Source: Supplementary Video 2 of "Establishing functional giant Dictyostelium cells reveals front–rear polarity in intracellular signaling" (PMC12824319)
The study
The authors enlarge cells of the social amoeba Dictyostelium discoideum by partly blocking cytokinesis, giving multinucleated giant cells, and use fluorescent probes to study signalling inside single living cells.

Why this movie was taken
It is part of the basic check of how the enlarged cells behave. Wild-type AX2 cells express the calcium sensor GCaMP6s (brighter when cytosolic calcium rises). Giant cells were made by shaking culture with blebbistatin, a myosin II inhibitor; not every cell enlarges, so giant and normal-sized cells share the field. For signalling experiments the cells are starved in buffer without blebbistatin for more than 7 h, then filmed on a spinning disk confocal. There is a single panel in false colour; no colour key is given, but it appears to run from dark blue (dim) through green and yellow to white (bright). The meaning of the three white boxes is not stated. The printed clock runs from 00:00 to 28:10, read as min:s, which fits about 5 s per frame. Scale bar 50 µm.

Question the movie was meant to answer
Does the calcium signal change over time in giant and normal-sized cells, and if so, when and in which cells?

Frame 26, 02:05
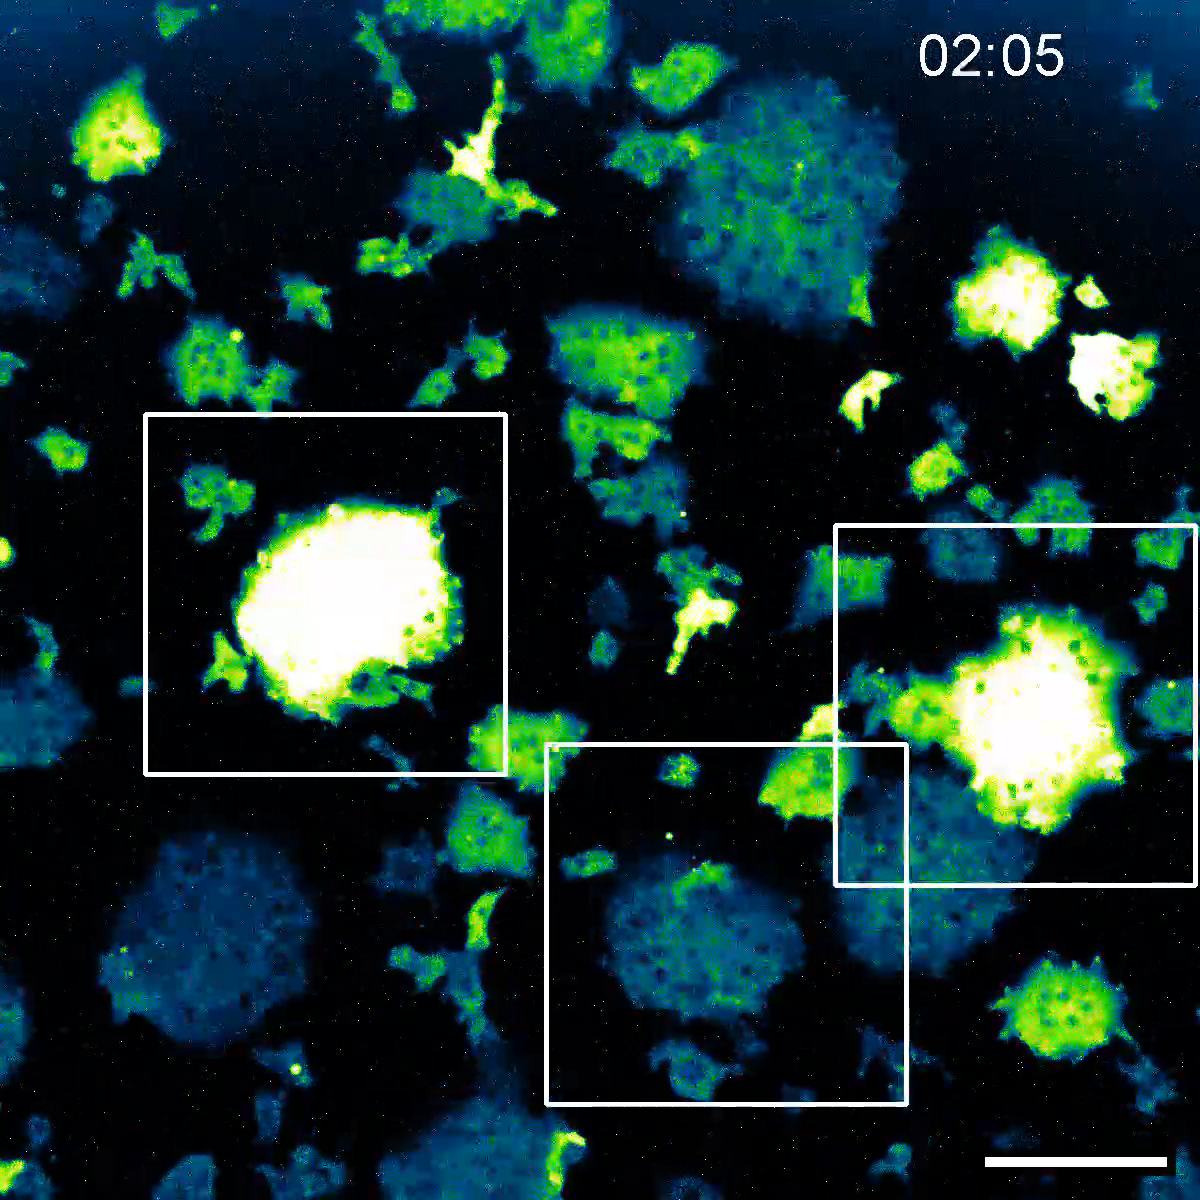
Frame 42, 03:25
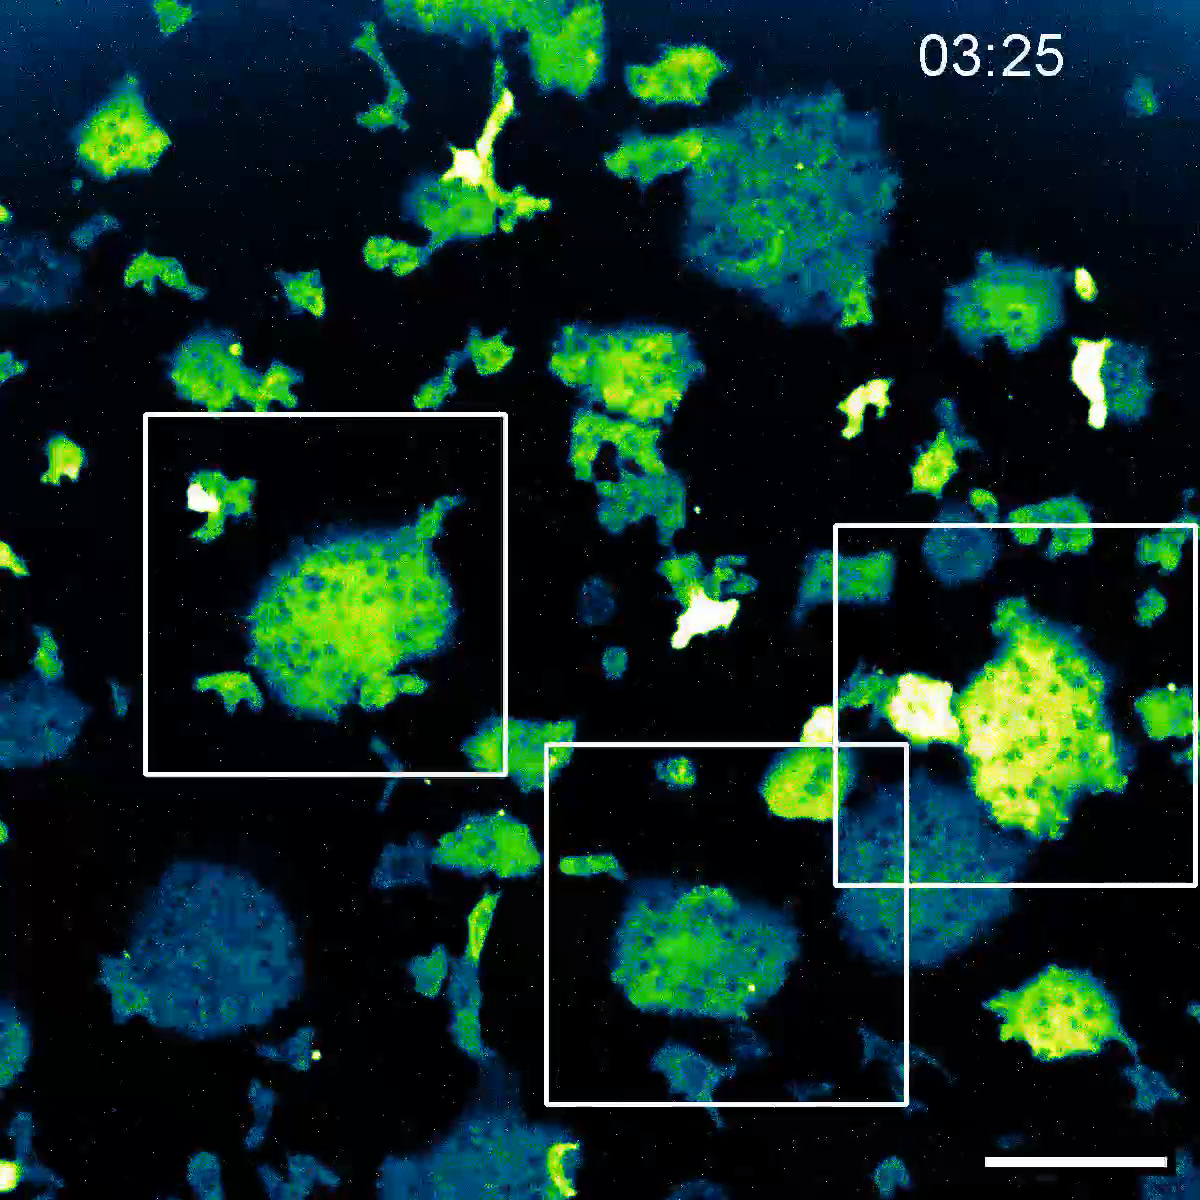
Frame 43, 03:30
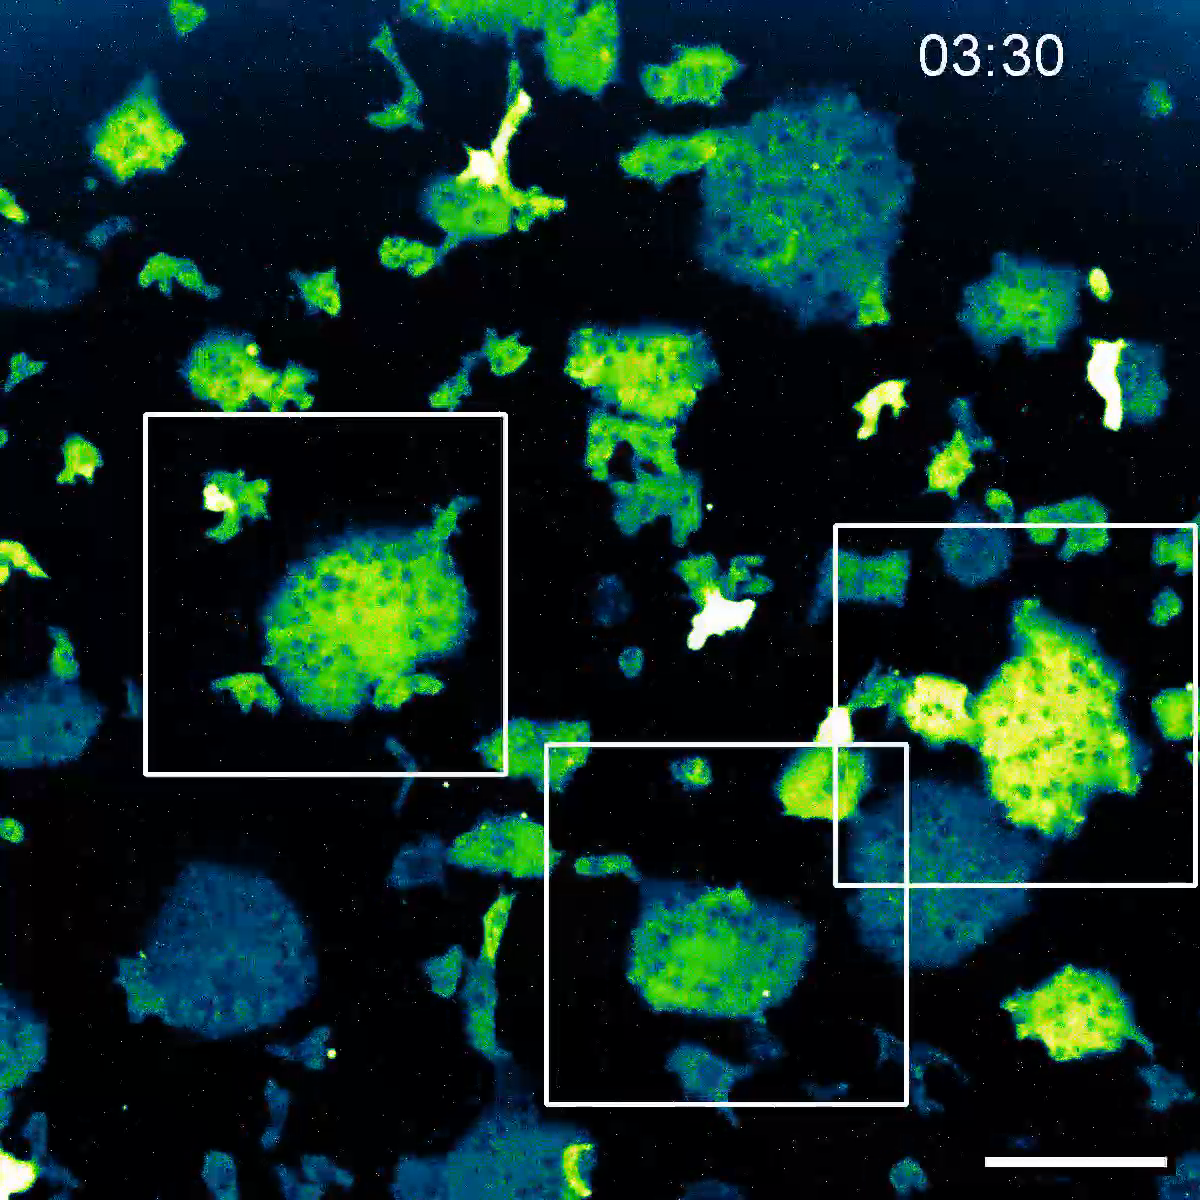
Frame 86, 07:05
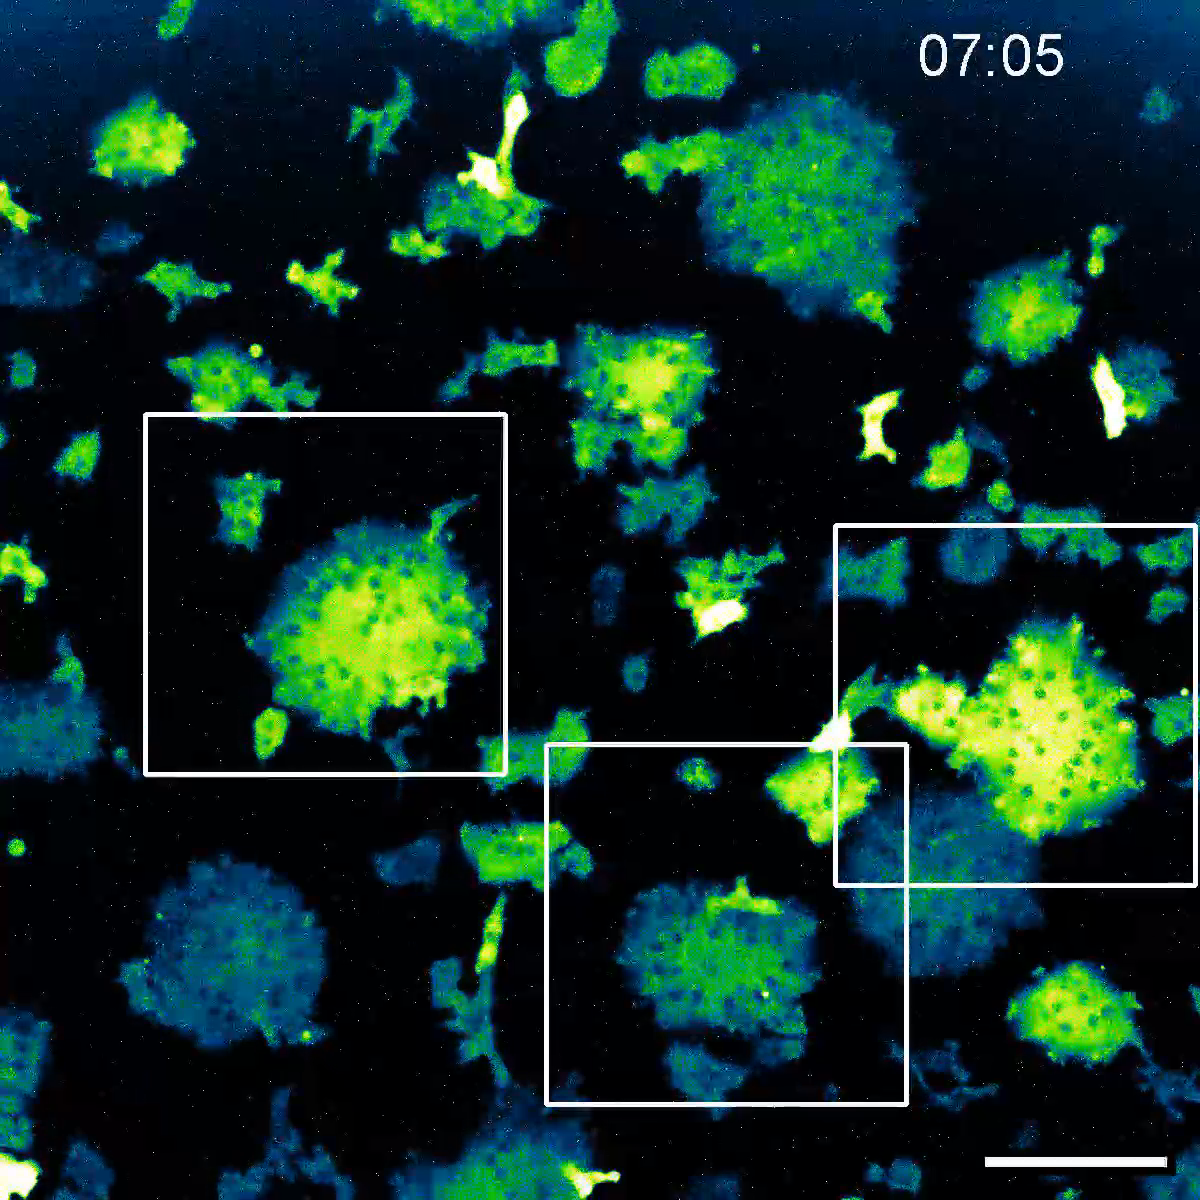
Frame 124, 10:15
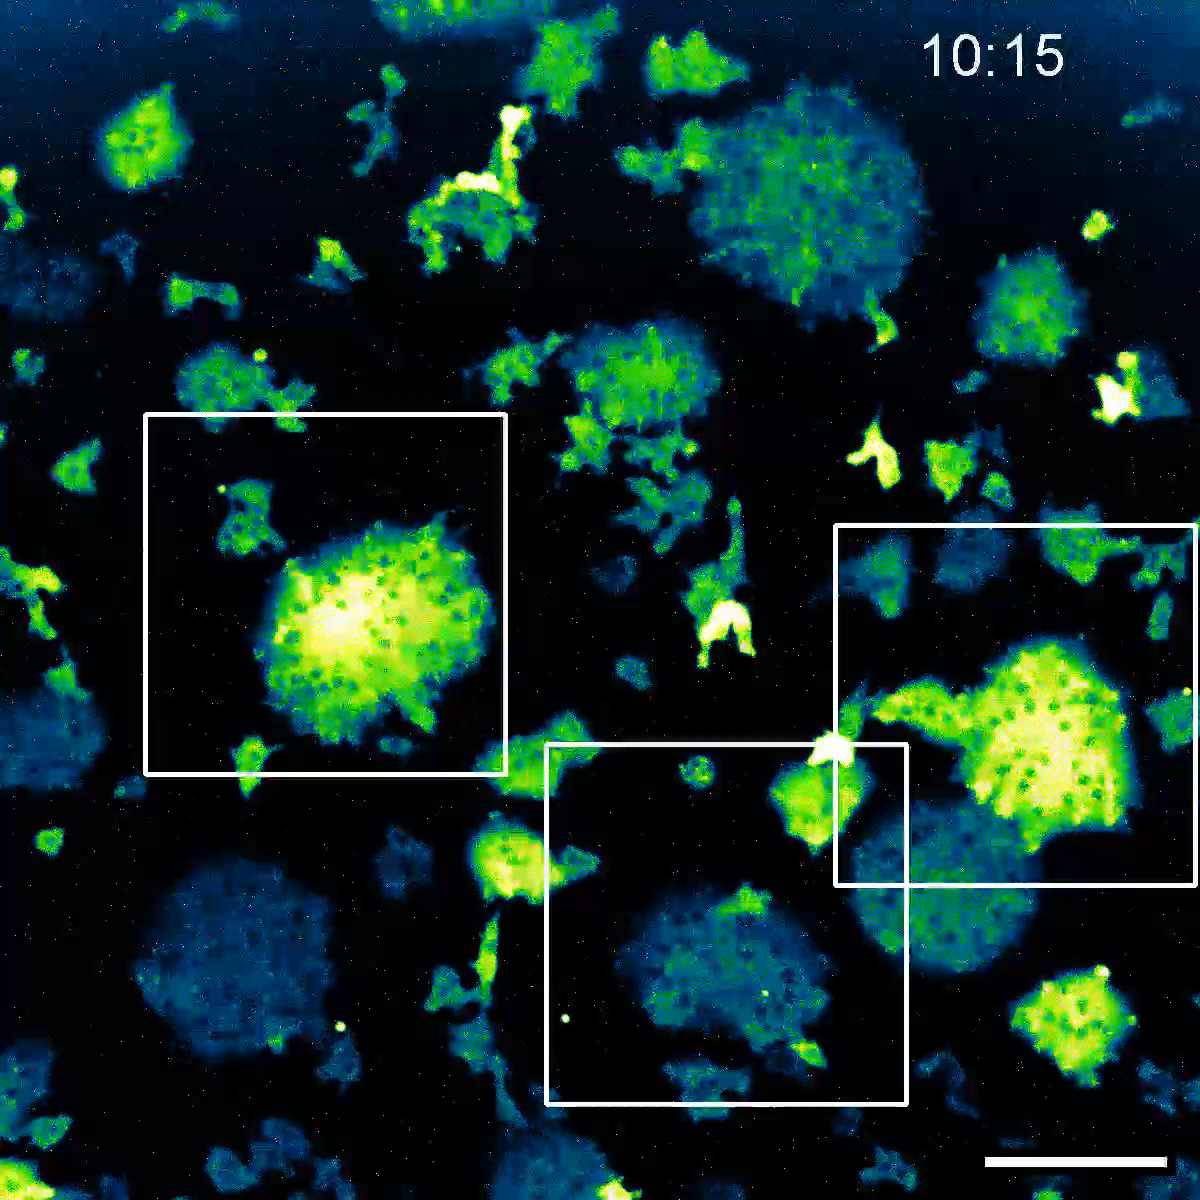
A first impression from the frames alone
Paired calcium transients about 25 s apart, which may also explain the out-of-order dim giant. Seen: the left- and right-box giants fire twice about 25 s apart in the first burst, and the left-box giant does so again in the second (09:55 then about 10:15–10:20) and weakly in the third. The dim giant shows an early rise at 26:15–26:20, alongside the right-box giant, and another at 26:40–26:45, again about 25 s apart; it also had a faint early rise in the first burst. The shortest repeat in a small cell is similar (14:50 to 15:15). Inference: about 25 s may be an intrinsic recovery time of the calcium release or entry machinery, and the 'late' dim giant may have a weak first and stronger second peak, so it need not violate the wave order. A two-phase response or a second incoming wave is also possible.

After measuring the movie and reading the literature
Paired calcium flashes 24 seconds apart, already known
When a signalling wave passes, four of the eight large cells measured flashed twice with calcium about 24 seconds apart, and one giant that seemed to answer late had a weak first flash on time; the paper already reports such two-phase responses in giant cells.

What could not be tested comes first: the movie has no cAMP probe, no mutant or inhibitor and only 5 s sampling, so the cause of the pairs is inferred.

Starving Dictyostelium cells relay cAMP waves that raise cytosolic calcium. Here four calcium bursts sweep the field bottom to top, about 8.3 minutes apart, at 9-11 µm/s. The first reader saw pairs of flashes about 25 s apart and suspected that a giant apparently out of order was answering twice.

The pairs are real in 4 of the 8 cells measured: ten clear doublets, 24.1 s apart, SD 1.6 s. The other four giants show no clear second peak in 14 cell-waves. Events picked automatically show an excess of 4-6 frame lags during bursts (20 against 8.6 shuffled) and none between them, though the detector's blind spot for short lags inflates that contrast.

The dim giant's weak first flash is not light from its bright neighbour: the sector farthest away rises, falls and rises again while the neighbour stays at its maximum. In all four bursts its first flash lies within about one frame of the time predicted from the other cells, and its second 4.0-4.7 frames late. It is not out of order. In bursts 1-3 the second flash is simply larger; in burst 4 the two are about equal.

An intrinsic 25 s clock is not supported. Video 13 gives about 25-30 s but Video 12 gives 40-45 s, and half of the cells measured show no clear second peak. A trailing second wave is less likely, because single-peaked giants share the field, but refractory cells could hide it. The best reading is a two-phase response whose balance differs between cells and waves.

The paper already reports this. Fig. 6, Fig. 7, Supplementary Figs. 13 and 14 and the Video 12 legend describe biphasic calcium, with intervals of about 25-45 s, and Fig. 7 ties the second phase to an actin wave. Supplementary Fig. 2b plots this movie and shows an early pair in giant No. 3. Other GCaMP studies opened describe single transients in the passages read.

One further trend emerged on checking. In all four doublet cells the second flash fades relative to the first over the four waves, from 1.19 to 0 in the left giant and 1.06 to 0.09 in the right; in the dim giant only from wave 2 onward. This contradicts a fixed balance per cell. It rests on four cells in one false-colour movie with saturation in the first burst, and some single-peaked giants dim as well. Unsaturated raw traces over more waves would settle it.

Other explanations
1. Fixed recovery time of release or entry machinery. For: SD 1.6 s over 10 doublets here. Against: 40-45 s in Video 12; missing second peaks. About 20% as the rule for the delay; can coexist with a two-phase response.
2. A second extracellular wave about 24 s behind. For: similar delay in 4 separate cells, and its fading over successive waves in all four could be a shared cause. Against: four giants in the same field show no clear second peak; Fig. 7 and Supplementary Fig. 14 show a second phase with its own spatial pattern inside a single cell. About 15%; not excluded, since cells can be refractory.
3. Spill-over causes the dim giant's early rise. Against: timing and place. Under 3%.
4. Chance pairing in a busy burst. Against: shuffle test and recurrence in the same cells. Under 5% for the four named cells; individual small-cell pairs may be chance.
5. Focus or stage shift. Against: neighbours do not flash together; the only jump found is into frame 43. Under 2%.

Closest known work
Nearest: PMC12824319 (source; opened in part, figures viewed). Same cells, probe and two-phase response, including intervals of about 25-30 s (Fig. 7, Supplementary Fig. 14) and 40-45 s (Fig. 6). Left as new: the wave-order reading of one giant, and the fading second phase.
PMC9300675 (opened in part): GCaMP6s waves in aggregation, period 5.29 min, absent in iplA-null; one peak 16 s after added cAMP; no doublets in the passages read.
PMC13696953 (opened in part): GCaMP3, one transient at about 12 s, IplA-dependent; no second peak in the passages read.
PMC555953, PMC555532 (abstract openings only): cAMP-evoked calcium rise from stores plus influx; a possible basis for two phases. A search for fading second peaks found nothing matching.

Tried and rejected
First ROIs were misplaced by the title strip of the sheets; redone. Spill-over: rejected. Stable phase balance per cell: contradicted by the fading ratios and dropped. Burst-specific delay as a sign of a shared second wave: means 22.5-25.8 s, too close for 5 s sampling. Position of the second phase inside cells: toward the wave-source side in the dim giant in bursts 1-3, but no consistent pattern in the left giant or in burst 4, so not claimed. Lags under about 3 frames cannot be tested. Videos 14 and 15 and the cAMP movies were not opened.

